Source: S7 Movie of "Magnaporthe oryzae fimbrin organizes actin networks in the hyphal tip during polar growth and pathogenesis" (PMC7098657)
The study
The authors use Airyscan super-resolution live-cell imaging of M. oryzae to look at the actin cytoskeleton during hyphal tip growth and rice infection, and ask what MoFim1 does in it, using a deletion mutant and fluorescently tagged proteins.

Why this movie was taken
It is part of the description of where MoFim1 is found in the cell. It shows a growing vegetative hypha (not inside a plant) of the Mofim1 deletion mutant expressing two markers: Lifeact-GFP (green, labels actin filaments) and MoFim1-mCherry (red, driven by its native promoter). Three panels show the same hypha side by side: A, Lifeact-GFP; B, MoFim1-mCherry; C, apparently the merge (not described in the caption). Arrows in A and B mark the Spitzenkörper (Spk), the organizing center for hyphal growth. The clock (min:s) runs from 0 to 03:05.135 over 35 frames, about 5.4 s apart if evenly spaced. Scale bar 5 µm.

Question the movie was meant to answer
Where is MoFim1 in a growing hypha, and how does its distribution relate to that of actin over time?

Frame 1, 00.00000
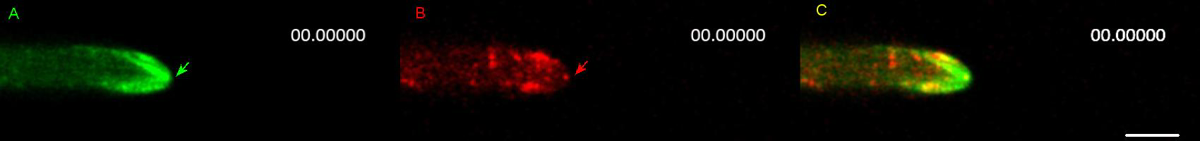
A hypha grows only at its tip: motors carry secretory vesicles along microtubules and actin cables to the Spitzenkörper, which distributes them to the apical membrane to supply new membrane and wall material. In other filamentous fungi, formin-nucleated cables serve this delivery, while branched, Arp2/3-dependent actin patches form a subapical collar where endocytosis retrieves membrane. Fimbrin crosslinks filaments and is classically found in those patches. Here MoFim1-mCherry, driven by its native promoter, should be the cell's only fimbrin, so the movie can test which actin structures it occupies and whether it follows them over time.

The tip is already strongly polarized. Lifeact-GFP marks thick filament bundles that converge on the apex, probably cables feeding the Spitzenkörper. MoFim1 is more selective: it concentrates in cortical clusters on both flanks behind the dome, where it overlaps actin in what is probably the endocytic collar, and leaves much of the actin-rich dome weakly labelled. A small MoFim1 focus also sits with actin at the very apex, at the marked Spitzenkörper. Farther back, MoFim1 forms scattered puncta, some with little matching Lifeact signal. One frame cannot show growth or turnover, and overlap at this resolution does not prove that MoFim1 is crosslinking those filaments.

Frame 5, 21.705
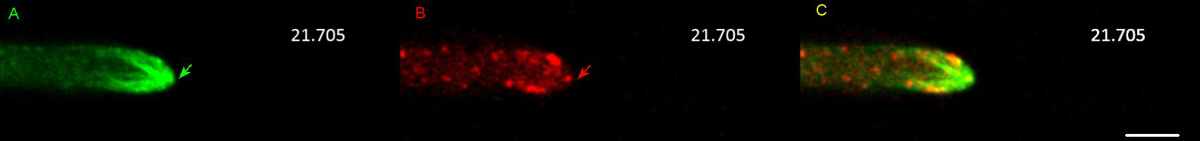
The hypha extends while its tip machinery stays in place and its parts rearrange. The apex advances about 0.3 µm in 22 s, a small step but shared by both markers, and the Lifeact-labelled bundles keep converging on it. The individual strands change in contrast and spacing, so this scaffold is probably being remodelled as it moves forward.

MoFim1 changes faster. Its flank clusters split, merge, brighten or fade between successive 5 s frames, and the puncta farther back seldom keep a recognizable pattern, yet the subapical zone stays enriched. That fits a collar maintained by short-lived patches: fimbrin stays about 13 s in each endocytic patch in Aspergillus (PMC12422587), and actin-associated patch proteins last roughly 20 s in fission yeast (PMC6977972). Patches moving or leaving the focal plane could also contribute, and this sampling cannot separate these. The small MoFim1 focus at the Spitzenkörper can be found at every time point, dimmer and nearer the membrane at 11–16 s and brightest at 22 s, so its position at the advancing apex is more than a momentary coincidence. Most of the cable-rich dome still carries little MoFim1.

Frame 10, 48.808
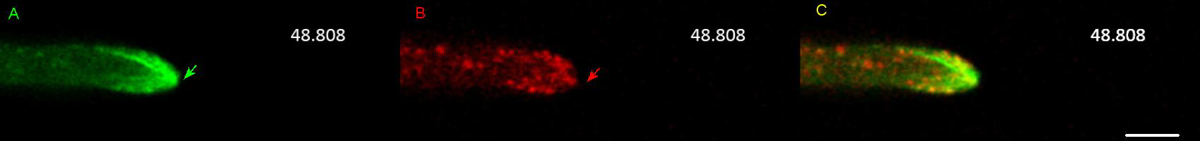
The tip actin now separates more clearly into two populations, and MoFim1 favours only one of them. Several of the strands converging on the Spitzenkörper give way to one prominent cable, which runs obliquely back from the apex toward one flank. It stays recognizable from about 32 s to 48 s with little MoFim1 along it, while MoFim1 clusters lie outside it, against the cortex. Strands may have bundled together, or one cable may have shifted into focus. Its persistence suggests that other crosslinkers, or very sparse MoFim1, hold it together.

The MoFim1 clusters still rearrange between frames: a row of cortical puncta behind the collar at 27 s is unrecognizable 5 s later, and the large flank cluster has broken into smaller specks by 48.8 s. The collar nevertheless keeps its distance from the apex as the tip advances another 0.3–0.4 µm, close to the earlier rate. At the Spitzenkörper, MoFim1 dims near 38 s, returns at 43 s, then looks diffuse, so its accumulation there probably fluctuates while actin remains.

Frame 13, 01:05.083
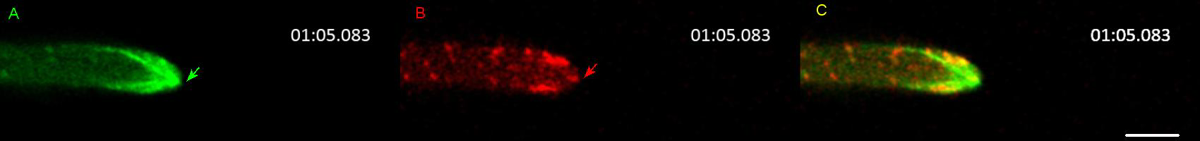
The subapical collar gathers its MoFim1 back against the cortex, so the fragmentation seen at 48.8 s was temporary. Specks first regroup into separate clusters on both flanks (54 s), then form a nearly continuous cortical band on each side by 65 s, while signal between them weakens. Two facing bands are what a ring-shaped collar would give in a median optical section. New patches probably assemble beside existing ones faster than old ones disassemble, although a shift from grazing to median focus could give the same change. The bands overlap Lifeact at the cell edge, as expected for fimbrin in endocytic actin patches.

The oblique cable still reaches the Spitzenkörper with little MoFim1 along it, and bundles from both flanks converge there in a V, clearest at 60–65 s. After its diffuse phase, MoFim1 is focal at the apex again at 54, 60 and 65 s with nearly constant brightness, so it can stay concentrated at the Spitzenkörper for at least 10 s as the tip advances another 0.2 µm or so.

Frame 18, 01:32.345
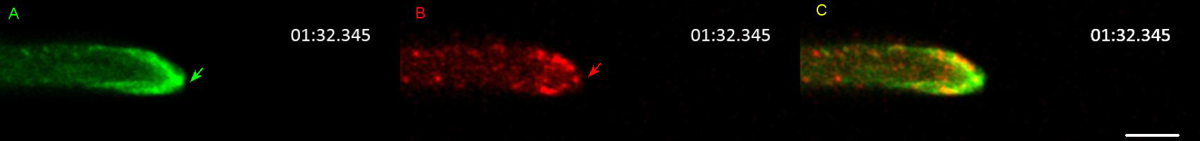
The two MoFim1 pools behave differently: the collar is rebuilt in place, while MoFim1 farther back appears only in brief bursts. Both flank bands persist just behind the dome, although their clusters regroup at nearly every time point, and by 92 s puncta on the oblique cable's side reach forward toward the apex. The tip advances about 0.4 µm, near its earlier rate, so assembly of new patches probably keeps pace with growth.

Behind the collar, a group of MoFim1 puncta appears at 76 s, is joined by new, partly elongated ones at 81 s, and has mostly gone by 87 s. Several of them match small Lifeact spots at the same time point or the one before, while others have no visible partner. They are therefore probably short-lived actin patches on the upper or lower cortex, although movement through focus could also make them appear and vanish.

The oblique cable splays into several strands by 76 s and by 92 s merges into a broader flank bundle, so it too is remodelled, only more slowly than the patches. At the Spitzenkörper, MoFim1 is focal at 70–76 s, weak at 81 s and focal again at 92 s, while actin stays.

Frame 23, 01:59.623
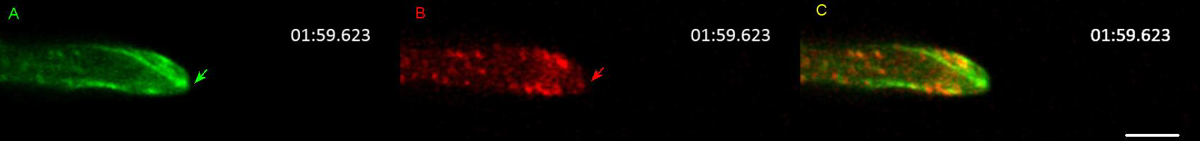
The oblique actin cable separates from the flank bundle again, so the earlier merging was temporary. It emerges by 103 s, is distinct at 108 s, and by 120 s runs thin and straight from the Spitzenkörper to the flank. MoFim1 shows no continuous line along it but fills the space between cable and cortex with collar patches that regroup throughout. On the opposite flank another Lifeact bundle lengthens backward, from about 8–9 µm behind the apex at 98 s to about 12 µm at 120 s, while the actin filling the dome becomes less dense. Apical actin is probably being rebundled into fewer, longer cables, though a focal shift could also sharpen them. The tip advances another 0.3 µm or so with its collar still behind it.

Many rear MoFim1 puncta coincide with small Lifeact spots, notably near the cortex at 114 s and in a pair at 120 s, as expected for actin patches. Most last no more than one or two time points.

At the Spitzenkörper, MoFim1 peaks as a sharp focus overlapping actin at 108 s, then fades by 114 s and is hard to distinguish at 120 s while actin remains, again suggesting intermittent recruitment.

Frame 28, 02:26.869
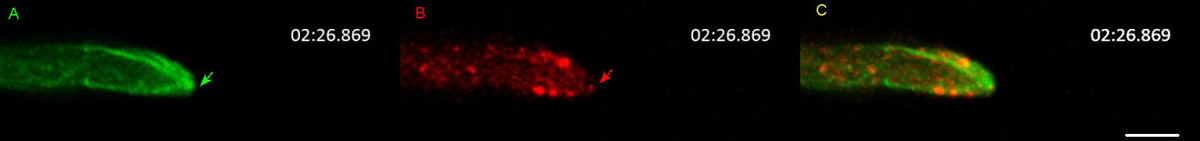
The two sides of the MoFim1 collar turn over independently. One flank keeps a dense cortical band overlapping Lifeact throughout, while the opposite flank goes from a compact band at 125 s to separate puncta at 130 s, then diffuse signal at 136–141 s, and has three distinct puncta by 147 s. A Lifeact bundle along that flank stays sharp during the diffuse phase, so defocus alone is an unlikely cause; patches there probably disassembled and new ones formed locally. Some of the new puncta sit where Lifeact was locally bright 5 s earlier, so actin may arrive before MoFim1, or the two channels may not have been exposed at the same moment.

That flank bundle stands out again after looking broken near the tip at 125 s. Behind it, a wavy Lifeact strand becomes visible in the older hypha from 136 s and curves toward the bundle's rear end by 147 s, so cables now extend beyond the tip zone. The oblique cable pairs with a second strand at 125–130 s, then becomes less distinct near the apex by 147 s. Neither it nor the flank bundle carries a continuous line of MoFim1. At the Spitzenkörper, MoFim1 is focal at 130 s, weaker at 136 s and visible again at 141–147 s, as the tip advances 0.5–0.6 µm.

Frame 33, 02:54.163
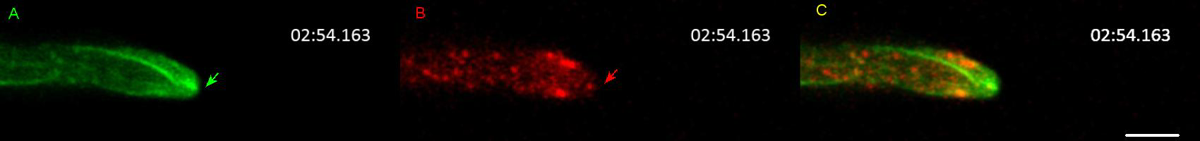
The oblique actin cable and the MoFim1 collar briefly lie together and then separate, which helps show which structure holds MoFim1. At 152–158 s part of the cable thickens beside the cortex and its outer edge overlaps MoFim1. From 163 s it runs thin and straight to the Spitzenkörper, clear of the cortex and with MoFim1 barely above the neighbouring cytoplasm, while the MoFim1 clusters stay at the membrane. The overlap therefore probably came from patches pressed against the bundle, although brief crosslinking cannot be excluded.

The opposite flank's bundle shortens toward the apex at 152 s and is largely diffuse by 158 s, yet MoFim1 persists there: its puncta regroup into a band by 163 s and a compact cluster by 174 s. This collar does not need a visible cable beside it. In the older hypha, by contrast, a curved Lifeact cable brightens along that same side and runs back to the edge of the field by 174 s. A few MoFim1 puncta lie near its forward end, but MoFim1 does not outline it.

MoFim1 at the Spitzenkörper is mostly weak, with faint foci at 163 and 174 s, while actin remains strong and the tip advances about 0.4 µm.

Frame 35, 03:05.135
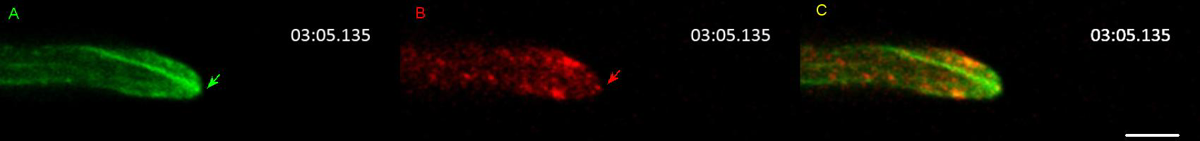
The hypha ends the movie with the same tip organization, still advancing (about 0.2 µm here, roughly 2.8 µm over three minutes), while the molecules within it keep turning over. MoFim1 stays enriched in both flanks of the collar although its clusters change shape: one spreads and then lies along the cortex by 185 s, and the opposite one shrinks to a compact spot. The collar is therefore probably a moving zone of patch assembly.

The oblique cable shows two strands near its middle at 180 s, then runs as one straight bundle to the Spitzenkörper, still with little MoFim1. Long Lifeact strands now also run along the older hypha, two of them roughly parallel by 180–185 s, and MoFim1 does not trace these either. At the Spitzenkörper, MoFim1 forms a small focus beside strong actin at 180 s and remains at 185 s, so the weak phase was temporary.

Rear MoFim1 puncta are replaced at each time point. An elongated group at 180 s lies near the forward end of the rear strands, with Lifeact matching only part of it, and is gone 5 s later; it could be several neighbouring patches or one moving, so its identity stays open.

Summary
The hypha grows by delivering wall and membrane material to one site. Actin cables converge on the Spitzenkörper, while a collar of patches behind the dome probably retrieves excess membrane by endocytosis, as in other filamentous fungi. Over 185 s the apex advances about 2.8 µm (roughly 0.9 µm/min) and both structures travel with it, the collar staying about 3–3.5 µm behind the apex.

Thick Lifeact-labelled bundles fill the dome at 0 s. From about 32 s an oblique cable is prominent; it splays at 76 s, merges with the flank bundle by 92 s, separates again by 120 s and is a single straight bundle at 185 s. From about 80 to 140 s Lifeact in the dome falls by roughly a quarter while the signal behind it does not fall. The opposite flank's bundle lengthens backward, and from 136 s long strands appear in the older hypha. Actin is probably redistributed from a dense cap into longer cables, unless focus changed. MoFim1 reorganizes faster: its collar clusters regroup between most 5 s frames, and its rear puncta keep no pattern beyond about 11 s. The tip therefore keeps a steady organization although its parts are continually replaced, probably by patch assembly that follows the advancing apex.

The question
The movie answers where MoFim1 is, but only partly how it follows actin. MoFim1 is enriched in a subapical cortical collar overlapping Lifeact, probably the endocytic patch zone. It also forms a small Spitzenkörper focus that recurs throughout, distinguishable at most time points, brightest at 22 and 108 s and weakest around 114–125 s. Farther back it forms short-lived puncta that match Lifeact spots more often than chance, though not one for one. Long cables carry little MoFim1, best seen at 32–49, 163–169 and 180 s. Another study of this fungus also places MoFim1 in patches, collar and Spitzenkörper, and reports no stable Spitzenkörper actin without it (PMC10803693). The steady apical actin here suggests that tagged MoFim1 works. Single optical sections 5 s apart cannot track individual patches, exclude sparse MoFim1 on cables, or show what MoFim1 does there.

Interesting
MoFim1 sits at the Spitzenkörper, whereas fimbrin is absent from it in Aspergillus nidulans (PMC12422587). Its brightness fluctuates about twofold. Recruitment may be pulsed, perhaps with vesicle supply, or the small focus may leave the focal plane. Apical Lifeact is too bright to reveal changes before about 115 s, so actin may fluctuate too. I am fairly sure of the recurring focus, unsure of the cause of its fluctuation. Fast volumetric imaging with an exocyst marker would help.

At rear MoFim1 puncta, Lifeact is raised at the same time point and the one before, but hardly at the one after. Actin may assemble before MoFim1 arrives, or the GFP image may simply be taken first. The asymmetry is clear, its cause open; it could explain some puncta without matching actin. Simultaneous two-channel imaging with an endocytic coat marker would decide.

The growth axis turns slightly. The apex shifts sideways by about 0.8 µm, away from the oblique cable's flank, while the older hypha stays in place. Part of this continues a slant present at the start; its path steepens by several degrees later. Asymmetric cables might steer the Spitzenkörper, or merely follow it. The turn is fairly certain, the link speculative. Tracking a vesicle marker with Lifeact in many hyphae would test which moves first.

